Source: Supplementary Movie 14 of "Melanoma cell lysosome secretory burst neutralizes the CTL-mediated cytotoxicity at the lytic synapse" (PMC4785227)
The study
The authors film human melanoma cells in culture together with human cytotoxic T lymphocytes (CTL) that recognise a viral peptide loaded on the melanoma cells, and study the melanoma cell side of the contact, in particular its late endosomes/lysosomes.

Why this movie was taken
It is the non-targeting shRNA control for experiments in which SNAP-23, a SNARE protein known to mediate lysosomal vesicle exocytosis, is silenced. The melanoma cells are D10 (metastatic melanoma line), transfected with control shRNA and pulsed with peptide. CTL were preloaded with the dye CMFDA (green). Avidin-sulforhodamine (Av-SRho, 8 µg/ml) is in the medium; it binds serglycin proteoglycans exposed at the cell surface when granules or lysosomal vesicles fuse with it, and is shown in a pseudo-colour intensity scale. Single panel, fluorescence over a grey image, spinning-disk confocal. The printed clock (minutes:seconds) runs from 13:02 to 44:28. Scale bar 5 µm.

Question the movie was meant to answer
Does Av-SRho signal on the control melanoma cell change during the recording with CTL, and if so when and where?

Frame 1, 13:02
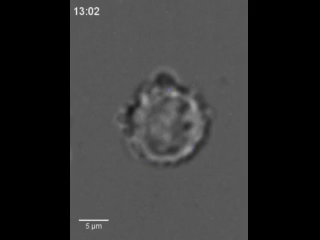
The single D10 melanoma cell has not yet been reached by a CTL: it is rounded, about 15 µm across, with small blebs or protrusions on its margin, and no CMFDA-labelled cell is in the field. The cell presents viral peptide, which in this kind of assay sits on MHC class I, where the CTL's T-cell receptor can read it. On recognition a CTL normally forms a synapse and secretes perforin and granzymes from lytic granules; perforin opens the target membrane and lets granzymes in to trigger death. Target cells are not necessarily passive. In other cells, calcium entering through membrane damage drives lysosomes to fuse with the plasma membrane, which can help repair it (PMC8755444). SNAP-23 supports such fusion, and because the shRNA here is non-targeting, that machinery should be intact.

Av-SRho in the medium reports serglycin once a fusing vesicle exposes it, so new signal would mark exocytosis. It does not by itself say whose vesicle fused, since CTL granules also carry serglycin (PMC8873490), nor whether the fusion was provoked; position and timing relative to the contact will matter. At present the melanoma surface is almost free of Av-SRho, with just one barely detectable speck near the base of the largest protrusion, probably background or slight basal exposure. This is the baseline.

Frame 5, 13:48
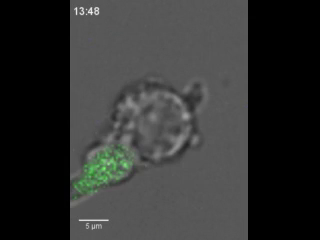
A CTL has found the melanoma cell and made first contact. The CMFDA-labelled cell entered with a narrow front still short of the target at 13:25; by 13:48 its broadened front is pressed against the melanoma margin while a thin tail trails behind. That front advanced about 4 µm in 23 s, typical of a crawling T cell. Its T-cell receptors are probably now sampling peptide-MHC, but its elongated, tailed shape suggests it has not yet stopped and rounded into a mature synapse.

The melanoma cell put out a finger-like protrusion on the side away from the CTL and had partly withdrawn it by 13:48. It was already long before contact, so this is probably spontaneous cortical activity, not a response to attack.

Av-SRho shows no signal at the contact, and the earlier speck is gone, which fits background. Neither cell has detectably exposed serglycin yet.

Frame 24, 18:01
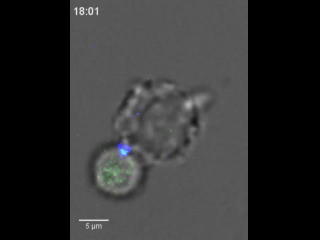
The CTL has formed a synapse, and serglycin is now exposed there. It first spread against the melanoma cell with a broad, cupped front by 14:57, its tail withdrawn, then changed shape and rounded by 16:52, holding on through a narrow contact. That sequence suggests antigen recognition and arrest. The CMFDA dip around 16:06 recovers by 17:15, and the CTL body looks brighter in the grey image while it lasts, so it is probably a focus shift, not dye loss.

Av-SRho is at most a speck at the contact at 16:29. By 16:52, as the CTL is seen rounded, it forms a weak band about 3 µm long, roughly 3 min after contact was seen; by 17:15 it has a bright, compact focus, which persists at 18:01. Exocytosis is therefore concentrated at the synapse. CTL lytic granules, melanoma lysosomal vesicles or both could supply it; the label straddles the interface, so this view cannot tell.

Faint specks on the melanoma cell away from the contact come first. They appear on the flank from 15:43 and near the far pole from 16:06, are clearest at 16:29 to 17:15, and weaken by 18:01. Because they precede the synaptic label, fusion of melanoma vesicles explains them best. It need not be a response to the CTL, since D10 cells filmed alone in the same reporter also carry scattered surface patches. The melanoma cell keeps reshaping its margin, with no obvious swelling or collapse.

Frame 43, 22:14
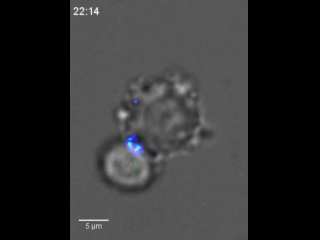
The synapse keeps accumulating exposed serglycin, so exocytosis probably continues there. The Av-SRho focus brightens between 18:47 and 19:56, then by 20:42 extends from a compact spot about 2.5 µm across into a band of roughly 4 µm along the interface. The CTL's contact broadens at the same time, so the band could reflect new fusions, spreading of serglycin already exposed, or both. It is no brighter at 22:14 than at 21:28, and may be slightly dimmer.

Part of the band now reaches beyond the CTL's edge onto the melanoma side. This fits melanoma lysosomal fusion, which control shRNA should leave intact, but CTL-released serglycin sticking to the target would look similar. Faint specks on the nearby melanoma flank, most numerous at 20:42, come and go and remain minor.

The melanoma cell keeps its nuclear outline and goes on remodelling its margin, becoming rougher by 22:14, without swelling or collapse. If a lethal hit was delivered, it has not visibly taken effect. CMFDA fluctuates reversibly until 21:28, so its dimness at 22:14 is probably focus.

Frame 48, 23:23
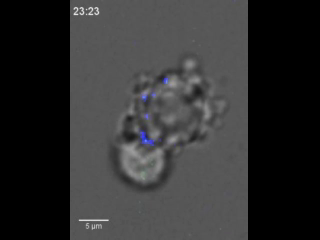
The melanoma cell now carries more exposed serglycin away from the synapse than at any earlier point, which favours exocytosis by the melanoma cell itself. Av-SRho specks cluster on the flank at 22:37, persist in changed positions at 23:00 and 23:23, and again mark the region near the far pole, about 10 µm from the contact. Lysosomal fusion after calcium entry would fit, but scattered label also preceded the synaptic signal, and D10 cells without CTL show it too, so constitutive fusion could be enough. Serglycin carried along the surface from the synapse, or internalised with bound avidin, could also place specks there.

At the synapse, the signal keeps a bright core until 23:00, then by 23:23 drops to a dim band lying on the melanoma side of the CTL's newly notched front. So fast a loss could be dispersal or uptake, but the pair also shifted by about 2–3 µm and the CTL has lost its CMFDA signal while looking brighter in the grey image, so a focus change is likely to contribute.

The melanoma margin becomes more blebbed, with a round bleb at the far pole. This could be early injury or cortical remodelling; the nuclear outline remains visible and there is no collapse.

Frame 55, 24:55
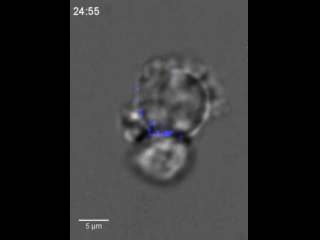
The CTL stays engaged and shifts about 3 µm along the melanoma cell, while exposed serglycin now lines more of their contact. Av-SRho, concentrated at one edge of the synapse at 23:23, sends a thin extension along the interface by 23:46 and occupies about 5–6 µm, with gaps, by 24:55. Its total does not rise, so spreading or dragging of existing serglycin with the CTL is enough to explain this, although new fusions along the moving contact are possible.

The bright core does not return. CMFDA is also almost absent throughout, while the CTL looks intact and unusually bright in the grey image with a dark surround, as it did during its earlier dips. The CTL is therefore probably sitting outside the confocal plane, and part of the synaptic label may be hidden with it.

Flank specks persist and by 24:32 follow the melanoma cell's outer margin, which favours surface exposure over uptake; their source is still unresolved.

The melanoma cell extends and reshapes large blebs through 24:32, and its main body becomes rounder, suggesting cortical contraction, possibly sublethal injury. Its nuclear outline is harder to trace, but it does not collapse.

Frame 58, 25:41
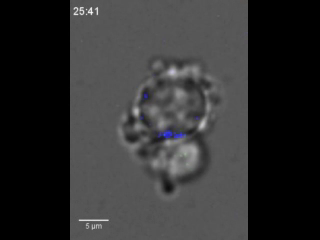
The CTL is probably remodelling the synapse while the melanoma cell's cortex contracts harder. By 25:41 the CTL body has moved about 3–4 µm along its target, and a lobed region and dark knob lie behind it. This could be a uropod, the tail of a T cell becoming motile again, but melanoma blebs at the same edge could contribute.

Exposed serglycin breaks into separate patches at 25:18, when the label is at its weakest since the synapse first lit up, then forms a band of about 5 µm by 25:41. The band is barely brighter than the patches, so regrouping or a small focus change explains it better than renewed fusion. It stays on the melanoma edge and lags behind the CTL, so simple dragging is less likely; the source remains open.

Blebs now surround much of the rounded melanoma body, consistent with injury, but it does not collapse. Some flank specks lie just inside its bright rim, weakening the earlier case against uptake. CMFDA shows only faint flecks, so most of the CTL is still probably out of the focal plane.

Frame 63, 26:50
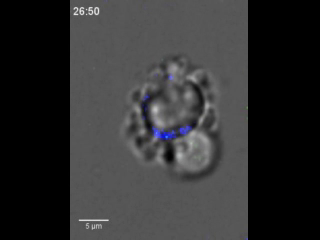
The melanoma cell is probably still exocytosing vesicles, because exposed serglycin is increasing on its own edge as the CTL moves off that stretch. The Av-SRho band changes little until 26:27, then by 26:50 thickens, brightens and spans about 6–7 µm. Its brightest part lies about 2 µm beyond the CTL's compact body, where serglycin left by the CTL would not be expected to keep increasing. This favours melanoma lysosomal fusion, though bleb contraction could also crowd existing serglycin or bring it into focus.

On the flank, a speck brightens at 26:27, then gives way to a weaker string along the rim, suggesting spreading or several small fusions.

The rounded melanoma body narrows from about 12 to 10.5 µm while blebs ring it almost completely, pointing to stronger cortical contraction and injury, although death is not established. The lobed region behind the CTL now joins this ring, so my uropod reading looks less likely, though the dark knob remains ambiguous.

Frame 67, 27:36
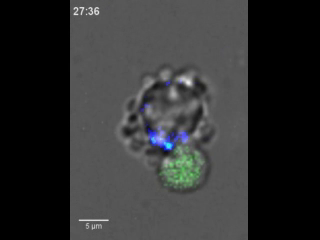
The melanoma cell is probably still exocytosing vesicles into the serglycin-rich stretch of its surface. At 27:13 Av-SRho brightens about 3 µm beyond the CTL's edge, before CMFDA returns strongly, which again favours melanoma lysosomal fusion over fresh CTL secretion, although clustering of existing serglycin remains possible. By 27:36 a second, brighter focus lies close to the CTL, where either cell could supply it. The signal also reaches farther into the cell's outline, suggesting membrane infolding, uptake or a tilted surface.

CMFDA rises sharply across the CTL at 27:36 as its body darkens in the grey image, so the CTL has come back into the focal plane with its dye intact. That focus change may exaggerate the Av-SRho gain.

The rounded CTL shifts back toward this stretch while its body moves outward, leaving a narrower contact, perhaps as it repositions or begins to loosen. The melanoma cell stays contracted and blebbed, but some far-side blebs shrink, so injury is not simply worsening.

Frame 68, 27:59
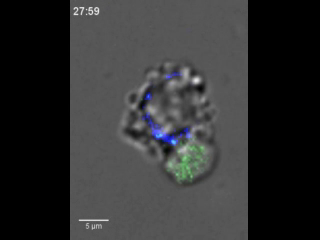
The serglycin label redistributes from the synaptic patch toward the melanoma cell's rim. Within 23 s, the Av-SRho patch of about 7–8 µm near the CTL becomes a thinner arc of roughly 10 µm running up the flank and loses about a third of its brightness around the foci. A flank speck brightens and a short line appears at the far pole, about 11 µm from the contact. Total label falls slightly, so spreading along the surface, or a focus change that brings the rim into view, explains the arc at least as well as new fusion. The far-pole line is the best candidate for a melanoma fusion, since direct CTL secretion is hard to place there.

The two bright foci persist but dim, and CMFDA dims with them, which also points to focus. The signal now hugs the body's edge, making a tilted surface likelier than uptake for its earlier inward reach. It mostly follows the base of the blebs, leaving their outer margins largely unlabelled.

The CTL changes from round to angular but stays attached, so it is probably repositioning. On the flank, melanoma blebs merge or widen into a broad lobe, and the cell interior looks coarser, which fits continuing injury but does not establish death.

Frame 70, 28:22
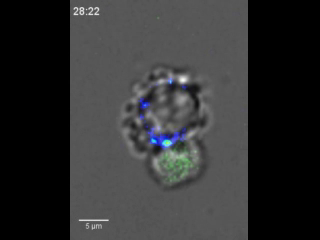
Exocytosis has probably resumed or intensified at the synapse. The Av-SRho focus nearest the CTL becomes clearly the brightest on the melanoma cell within 23 s, while its neighbour, about 2.5 µm farther along the rim, brightens less. CMFDA does not rise with it and is slightly dimmer, so a focus change favouring the CTL is an unlikely explanation, although crowding of existing serglycin could contribute.

The CTL has shifted about 2.5 µm back along its target, and its front now lies against the brightest focus. It may therefore have secreted fresh granules there, so this gain supports melanoma lysosomal fusion less specifically than the earlier signal beyond the CTL's edge.

Away from the contact, the flank arc thins and breaks into patches. One patch enlarges, and the far-pole line is replaced by a compact focus and a fainter speck. Exposed serglycin thus persists remotely, but is redistributing rather than clearly spreading.

The melanoma body stays contracted, round and ringed by blebs, without collapse.

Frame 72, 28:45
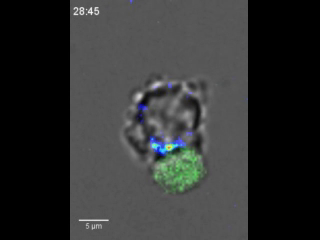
Exposed serglycin keeps building up at the synapse, so exocytosis there probably continues. The Av-SRho focus nearest the CTL reaches the highest intensity seen so far, its neighbour also brightens, and stronger signal now bridges them. Both foci stay about 2.5 µm apart within a band still roughly 6–7 µm long, suggesting repeated fusion or clustering at established sites rather than spread. CMFDA rises sharply across the whole CTL at the same time, so a focus change probably exaggerates the gain.

The CTL presents a broader front, and the brightest focus now lies within about 1 µm of its CMFDA-filled body. At that distance the label is effectively at the cleft, so CTL-secreted serglycin and melanoma lysosomal fusion fit equally well.

On the flank and far pole, Av-SRho weakens without disappearing, so the new accumulation is local. Far-pole blebs shrink and flank blebs merge into a smoother lobe, suggesting the melanoma cell is still remodelling its cortex, with no collapse.

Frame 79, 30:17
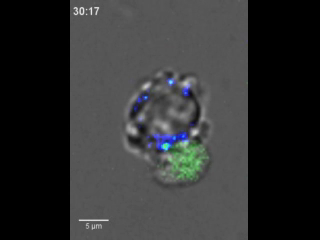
Exocytosis at the synapse has probably slowed, or existing serglycin is dispersing or being taken up, while the melanoma cell exposes more serglycin at remote sites. The brightest synaptic Av-SRho focus stays near its peak at 29:08, then fades through 30:17, when the label around it is down by about 30%. Its neighbour separates by 29:31 and is no longer distinct by 29:54. CMFDA stays fairly strong, so a simple focus loss is less likely. Weaker signal also extends along the contact toward the side opposite the labelled flank.

At the far pole, one patch strengthens from 29:31 and becomes a bright focus by 30:17, and a second on the adjacent shoulder gains steadily. Local growth more than 8 µm from the CTL favours fusion of melanoma vesicles, whether provoked or constitutive, although clustering of serglycin already exposed remains possible.

The CTL's CMFDA-filled body shifts away from the fading focus, leaving a pale lobe behind; this could be a thin trailing part of the CTL or a melanoma bleb. The melanoma body widens from about 10 to 11 µm and its flank becomes smoother while far-pole blebs persist, so the contracted cortex is beginning to relax.

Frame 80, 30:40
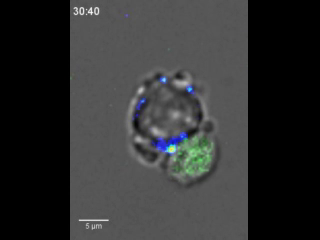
Serglycin at the synapse becomes more concentrated, and fresh exocytosis is possible but not needed to explain it. The main Av-SRho focus is clearly brighter within 23 s, beside the CTL's CMFDA-filled edge, where either cell could supply serglycin. The synaptic patch as a whole gains only slightly, and the focus has varied from frame to frame, so compaction of existing serglycin or a slight focus change could account for it.

Most of the exposed serglycin also seems held in patches anchored to the melanoma surface. The flank, far-pole and synaptic patches shift about 1 µm or slightly more in the same direction around the cell, and the CTL and several blebs shift with them, as if the attached pair had turned by roughly 10°. This argues against free spreading over this interval. The shoulder patch does not follow: it becomes brighter and more compact while moving slightly outward, so the turn is not perfectly rigid, or a different patch has come into view. The far-pole patch holds its brightness.

The CTL rounds up and the pale lobe behind it disappears, favouring a retracted CTL tail. The melanoma cell forms a broad bleb beside the synapse without collapsing.

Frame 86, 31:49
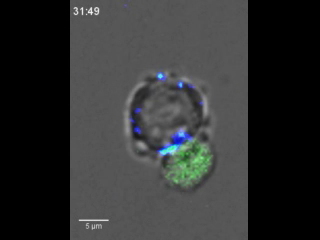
Serglycin exposed at the synapse is being reorganised along the contact, with further exocytosis possible but not required. The CTL swings on around the melanoma cell until 31:03, then back by about 20° by 31:26, and the far-pole and flank patches reverse with it by a smaller angle, so the pair is rocking. The main Av-SRho focus dims at 31:03, recovers by 31:26 beside a second focus, and by 31:49 the two have merged into a bar about 3 µm long, less intense at its peak. As the CTL stays broadly attached, it may be flattening the cleft and aligning existing serglycin. A separate patch strengthens about 1.5–2 µm inside the apparent interface, consistent with melanoma uptake or membrane infolding, or a tilted contact.

The far-pole patch sits on the outer edge of a bleb at 31:26 and remains outermost as the bleb flattens, favouring surface exposure there. The shoulder patch nearly vanishes at 31:03 and then returns, so its earlier brightening was weak evidence for new fusion.

The melanoma body widens from about 11 to 12.5 µm and its margin smooths as the bleb beside the synapse shrinks, suggesting further cortical relaxation or mild swelling, without collapse.

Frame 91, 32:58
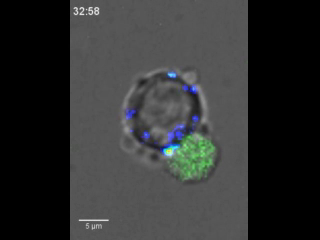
Serglycin at the synapse is concentrating into one hotspot, and gathering of label already there is enough to explain it. The Av-SRho bar shortens at nearly each step while its peak climbs, ending as a compact focus at the CTL's edge, the most intense point on the melanoma cell. Its total signal hardly changes as it tightens, so any new fusion by either cell is small or is balanced by loss. The CTL moves about 1–1.5 µm away from that edge, which may help sweep or crowd the serglycin there.

The patch inside the interface dims and loosens into a curved cluster, and a separate speck appears inside the flank rim by 32:35 and persists. Both fit melanoma uptake of avidin-bound serglycin, perhaps during membrane repair, though tilted surface membrane remains possible. A new focus on the melanoma margin just past the CTL's opposite edge appears at 32:12, then weakens, suggesting a small fusion there. The far-pole patch stays anchored.

Several small blebs replace the lobe beside the synapse, so the cortical relaxation I suggested is incomplete; the melanoma body keeps its width and does not collapse.

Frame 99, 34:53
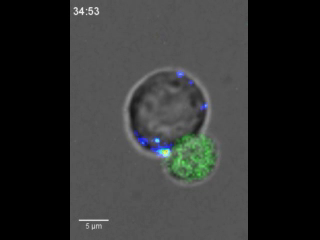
The melanoma cell has probably relaxed its cortex further. The small blebs withdraw almost entirely by 33:44, its margin becomes smooth and round, and its body widens to about 13 µm by 33:44 and then holds. That is still slightly less than its roughly 14 µm width at first contact, so in this plane it has re-expanded toward its starting size and not swollen beyond it. This fits recovery after membrane injury; without a dye for membrane integrity, the movie cannot show that the membrane is sealed. The nuclear outline blurs from 34:07, but new bright halos around both cells point to a focus change.

Serglycin stays concentrated beside the CTL: the hotspot is strong until 34:07, dips by 34:30 and partly recovers, spreading along the melanoma margin. Overall this shows retention more than clear new exocytosis. The cluster inside the interface fades, while a separate inner focus persists toward the flank, again possible uptake.

Flank patches appear to move several micrometres toward the hotspot, while a patch on the opposite side moves away from the CTL. The CTL itself hardly turns, so turning of the melanoma body beneath it or surface flow could do this, and not all patches are as firmly anchored as I suggested. The CTL remains rounded and attached.

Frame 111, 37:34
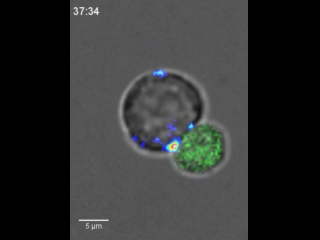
Exposed serglycin is building up again beside the CTL. The Av-SRho hotspot is subdued at 35:16 to 35:39, then gains about a third by 36:48 and stays near the top of the intensity scale at 37:34. CMFDA shows no matching rise, which makes further fusion likely at this site, although crowding of existing serglycin or a focus change could contribute, and either cell could be the source.

At the far pole, the patch lengthens and brightens by 35:16, splits, and ends as one compact patch, again consistent with small melanoma fusions or clustering. From 35:16 this patch, the hotspot and the CTL all shift the same way around the melanoma cell: the hotspot and CTL by roughly 10–15°, the far-pole patch by about twice that. Turning of the pair therefore explains much of the apparent surface movement, but the far-pole label also moves or rearranges on its own. Inside the contact, a faint cluster flickers without steady gain, giving little further support for uptake.

The melanoma cell stays smooth and round at an unchanged width of about 13 µm, with a nucleus-like contour visible again. Recovery therefore looks somewhat likelier than progressive swelling, though survival is unproven.

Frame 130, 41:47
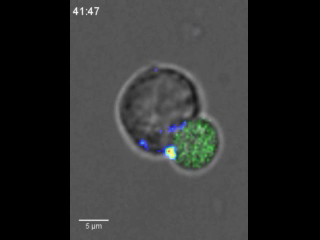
The CTL remains engaged and settles more closely against the melanoma cell, so the synapse is still being maintained. Its rounded body presses slightly into the target, and the contact, bounded by the hotspot and the opposite edge focus, lengthens from about 4.5 to 5.5 µm. The cluster I treated as possible uptake strengthens from 40:15 and by 41:47 joins that edge focus in a band against the CTL, so much of it was probably serglycin on a tilted contact membrane.

The hotspot stays near its peak until 39:29, dims through 41:01 and partly recovers, which suggests retention with at most modest new exocytosis. The far-pole patch spreads, then fades almost completely, so any fusion there has probably stopped; dispersal, uptake or movement out of the focal plane could remove it. Flank patches persist and regroup.

The melanoma cell becomes briefly angular, then rounds again without renewed blebbing, clear swelling or collapse. That is compatible with recovery, but does not prove it.

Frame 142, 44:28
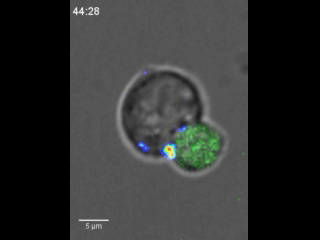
The melanoma cell keeps exposed serglycin concentrated beside the CTL, and renewed exocytosis may be adding a little to it. The Av-SRho hotspot broadens toward the melanoma side and loses its peak through 42:33, then regains an intense core by 42:56 and largely holds it to 44:28, ending as two close maxima. Its overall signal gains only about 15%, with CMFDA steady, so modest fusion, compaction of existing serglycin or a small focus change would all look like this. Across the contact, the band shrinks to a small edge focus, while flank patches merge without spreading.

The CTL stays attached, and a thin, CMFDA-poor rim bulges from its outer side by 44:28, perhaps the start of a protrusion.

About 31 min after contact, the melanoma cell is round and unblebbed, close to its starting width, with no visible collapse. In this control cell, Av-SRho thus rose from almost none to a weak synaptic band within about 3 min and a bright focus by 3.5 min, with weaker, shifting remote patches that began slightly earlier. Those patches favour a melanoma contribution, possibly constitutive, but neither the synaptic vesicles' source nor long-term survival is proven.

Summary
A peptide-pulsed melanoma cell and the CTL that recognises it form a synapse where granules or lysosomal vesicles fuse, exposing serglycin that avidin can bind. CTL lytic granules normally deliver perforin and granzymes; in other cells, membrane damage can trigger lysosomal exocytosis that helps repair (PMC8755444). Here the CTL touches the melanoma cell by 13:48 and rounds up by 16:52, when a weak Av-SRho band appears at the contact; it has a bright focus by 17:15. Faint specks on the melanoma flank and far pole begin slightly earlier (15:43 to 16:29) and become more numerous from 22:37. The synaptic signal lengthens, then dims while the CTL is out of the focal plane (about 23–27 min), and blebs ring the melanoma body as it contracts from about 14 to 10 µm. Stronger synaptic foci form from 27:36, and remote patches strengthen around 30:17. From about 29 min the body widens again; most blebs are gone by 33:44, when it is smooth and about 13 µm across. Serglycin stays concentrated at the CTL's edge, dimming and brightening until 44:28. The CTL is still attached and the melanoma cell has not visibly collapsed, which probably reflects resistance or recovery, though delayed death remains possible.

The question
Yes, Av-SRho rises on this control cell: the movie answers when and where clearly, but whose vesicles fused only partly. The melanoma cell is almost unlabelled at 13:02, and no signal marks the contact at 13:48. A speck at 16:29 becomes a weak band by 16:52 and a bright focus by 17:15. Label lines the contact at 24:55, and at 28:22 bright foci there accompany weaker flank and far-pole patches. The synapse keeps the strongest signal at 31:49 and 44:28, while the far pole fades. Remote patches favour melanoma exocytosis, but D10 cells filmed without CTL also carry scattered patches, so they need not be a response to attack. Companion movies help with the synapse. With CTL granules labelled in advance, another control cell shows fresh label mainly on the melanoma side of those granules; unpulsed D10 cells, and one SNAP-23-silenced cell whose CTL was mostly out of focus, show no comparable build-up at the contact. That favours a melanoma contribution, but CTL serglycin is not excluded here. Focus changes, notably CMFDA's return at 27:36, make intensities approximate, and single cells cannot establish SNAP-23 dependence.

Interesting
First, the melanoma cell blebs and contracts strongly, then smooths and returns almost to its starting width. That argues against net swelling in this plane and fits sublethal injury followed by cortical recovery. Epithelial cells attacked by a pore-forming toxin use both ESCRT-dependent blebbing and lysosomal fusion to repair (PMC8755444), and ESCRT repair protects targets from CTL perforin (PMC9288431); either could act here, but nothing in this movie reports it. I am confident of the sequence, although late focus changes may hide small blebs, but unsure of its cause. Calcium and membrane-integrity dyes, with perforin-deficient CTL, would test it.

Second, the late hotspot sits at the contact's edge rather than its centre (44:28). At about 32–33 min it tightens with little gain in total label, so serglycin may be swept there; fusion may also favour the margin, as its gain at 36 min suggests. The position is clear in this plane; the mechanism is a guess. Three-dimensional imaging with pH-sensitive lysosomal and granule reporters in separate cells would separate new fusion from clustering and identify the source.

Third, several patches, the CTL and blebs turn together by about 10° at 30:40, swing back by 31:26, and turn again by 37:34. Serglycin may be held on the melanoma surface while the pair rocks, though the shoulder and far-pole patches do not follow exactly. I am moderately sure. Tracking patches against a surface-membrane marker, with photobleaching, would test it.

